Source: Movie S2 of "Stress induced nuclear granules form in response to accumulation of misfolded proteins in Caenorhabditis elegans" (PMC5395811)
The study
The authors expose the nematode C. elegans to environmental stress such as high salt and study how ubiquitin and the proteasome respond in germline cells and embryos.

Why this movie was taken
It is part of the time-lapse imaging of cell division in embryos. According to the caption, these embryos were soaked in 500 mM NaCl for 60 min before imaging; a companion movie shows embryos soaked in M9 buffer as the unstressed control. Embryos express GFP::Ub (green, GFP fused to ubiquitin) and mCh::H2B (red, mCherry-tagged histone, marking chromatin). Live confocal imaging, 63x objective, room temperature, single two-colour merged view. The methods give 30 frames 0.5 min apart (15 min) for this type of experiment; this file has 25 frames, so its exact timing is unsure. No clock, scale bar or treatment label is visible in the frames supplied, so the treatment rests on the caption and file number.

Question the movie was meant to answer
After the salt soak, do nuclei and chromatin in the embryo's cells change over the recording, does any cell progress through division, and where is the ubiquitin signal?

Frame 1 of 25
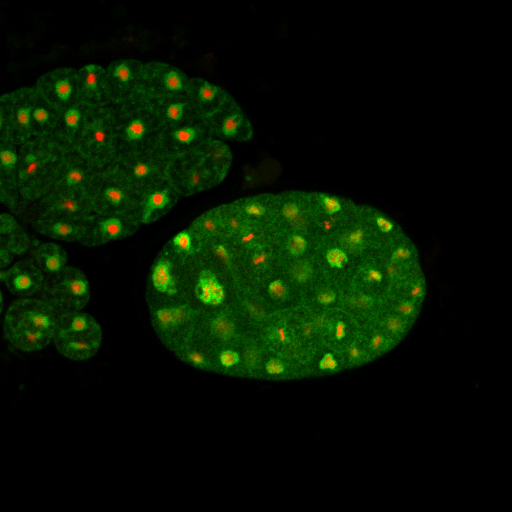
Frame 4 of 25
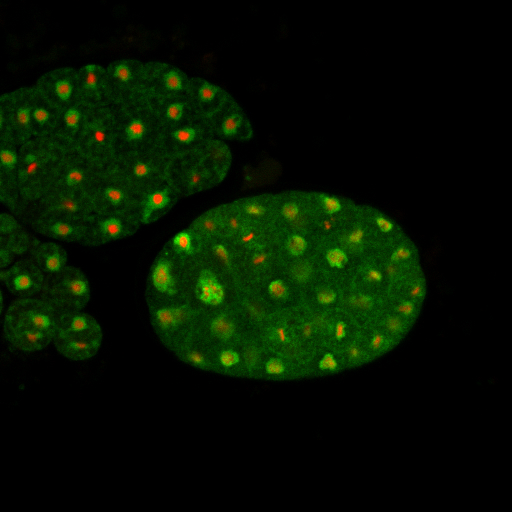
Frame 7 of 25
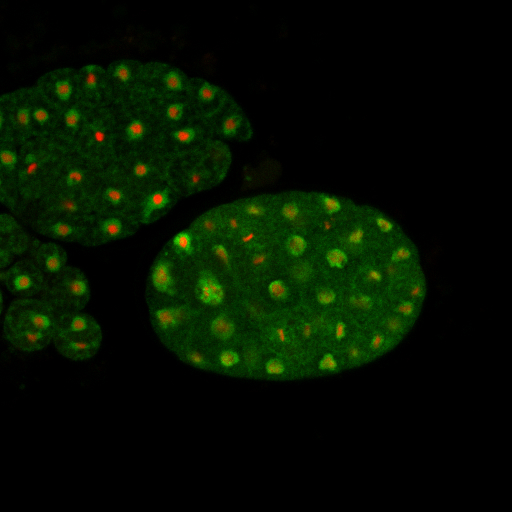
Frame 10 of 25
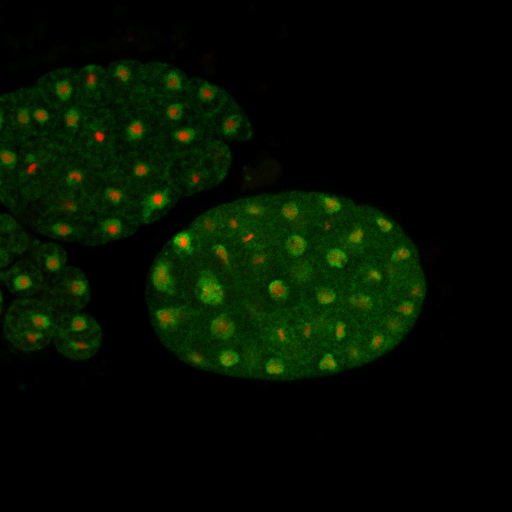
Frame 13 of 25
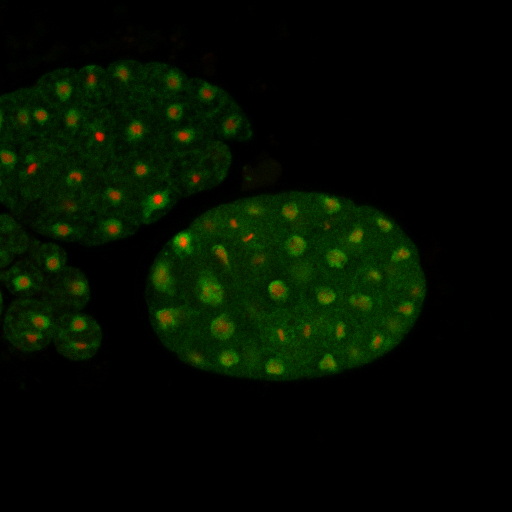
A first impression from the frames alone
Parallel bar pairs could be anaphase sets frozen part-way. Seen: some bars lie roughly parallel and their in-plane spacing does not grow over 25 frames; one member of the upper pair fades while the other stays sharp. Established: anaphase is normally quick and, once begun, hard to stop, and oxygen-starved embryos do not arrest there. Inference: true frozen anaphase would mean the force machinery itself stopped, for example by crowding or depolymerised microtubules, and would argue against a simple checkpoint hold. Neighbouring metaphase plates in sister cells would look the same.

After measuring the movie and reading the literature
Frozen chromosome bars; stopped anaphase not settled
In one salt-soaked worm embryo, five parallel bars of condensed chromosomes keep their spacing (to within a pixel) for the whole movie, but without a marker for cell borders or spindles it cannot be decided whether two of the three facing pairs are cells stopped while pulling chromosomes apart or neighbouring cells stopped just before.

The tests that would decide this, a membrane between the bars or a spindle on each, cannot be run on a ubiquitin and histone movie. What the pixels allow is mixed.

In anaphase, two parallel bars of chromosomes move apart. In one salt-soaked embryo, five bars form three facing pairs and none moves: spacings stay at 24.8 to 24.6, 26.0 to 26.3 and 32.4 to 33.1 pixels over 25 frames, with whole-field drift under half a pixel. In the unstressed embryo two of two dividing cells separate; one goes from 16.6 to about 27 pixels in a 30 s step. The upper bar that fades is leaving focus, since it broadens while other bodies brighten. So the observation holds.

Whether any pair is a stopped anaphase cannot be told. The right-hand pair of the lower row almost surely is not: one bar wears a ubiquitin halo that the other lacks, a faint arc lies between them (p=0.013, although the full ring is not significant), and their spacing is ordinary. For the upper pair and the left-middle pair, evidence points both ways. They face each other almost exactly. I first thought their 25-pixel spacing was the normal distance between nuclei, but with bars and dim bodies left out, in-focus interior nuclei lie about 32 pixels apart, and none of nine is as close. That favours shared cells. Yet another compact body lies only 20 pixels from the upper bar without facing it, so close packing occurs here without sisterhood. One bar of four has its own symmetrical ubiquitin cloud, as a whole spindle might; the other three fail, and the unstressed embryo shows no such cloud. No outline was found round A, B, L or M, and brightness does not sort bars into halves and wholes. I put separate metaphase cells at about 55% and at least one stopped anaphase at about 40%.

The source paper already reports that no cell progressed in ten stressed embryos, with cells 'halted at a variety of stages', and Fig. 10d shows this embryo, calling the right-hand bar metaphase. The passages read do not mention anaphase in stressed embryos. The nearest other paper, on oxygen-starved worm embryos, found metaphase cells but no anaphase among 256 mitotic cells. Chromosomes stopped after anaphase onset would be the new part, and that is not shown.

The cause is untested. Everything in the field is still and a neighbouring embryo looks broken up, so general loss of motion is a simple inferred reason. Depth stacks with membrane and tubulin markers in several embryos would decide it.

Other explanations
Stopped anaphase in A-B and/or L-M, about 40%. FOR: face-to-face parallel geometry in 2 of 2 pairs; spacing below 9 of 9 interior nuclei; control anaphase passes through the same distance; bar lengths alike (11.7 and 11.9 px). AGAINST: symmetrical cloud round L; M and L focal difference, though a tilted spindle would also give it; C lies even closer to A (20.5 px) without being parallel or facing, so close spacing here need not mean sisters; anoxic worm embryos show 0 of 256 anaphases (different stress). 
M-R as one division, about 3%: unlike GFP states, arc between, ordinary spacing. 
Cause of the stasis: general loss of motion (death, dehydration, crowding) is favoured by inference because nothing in the field moves more than about 1 px and the next embryo looks broken up; a checkpoint hold or an effect of the ubiquitin granules is not excluded. No viability, ATP or tubulin readout, so untested. 
Focus change as the reason B fades, about 95%: bodies enter and leave focus in the same frames. 
Repeated frames: excluded; every consecutive pair differs (0.94-1.29 grey levels).

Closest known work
PMC5395811 (source, opened at passages): same embryo, stasis at a variety of stages reported in 10 of 10 embryos; it does not discuss paired bars or anaphase arrest. PMC1343549 (opened at passages; nearest other paper): anoxic C. elegans embryos, metaphase 35.9% and anaphase 0% of 256 mitotic cells after 30 min, with reduced spindle microtubules; same is stopped plates, different are the stress and the fixed, stained cells. What would be new is a set of chromosomes stopped after anaphase onset under salt; that is not shown. PMC2265278 (not opened): spindle checkpoint genes. Searches on hypertonic block of anaphase returned no direct match.

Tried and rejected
My first spacing argument (25 px is the neighbour median) is withdrawn: it included the bars, dim bodies and edge cells; the stricter comparison goes the other way. Ring search for outlines: none significant as a full ring; R positive only on the arc facing M, one of several arcs tried. Bar brightness as half or full plate: control halves sum to about the whole (4300+6080 against 12280), but salt bars, best bleach-corrected values 4300-8800, show no two-to-one grouping. Cloud test: 1 of 4. Two extruded round cells at lower left each seem to hold two unlike chromatin bodies; overlap in depth is possible.

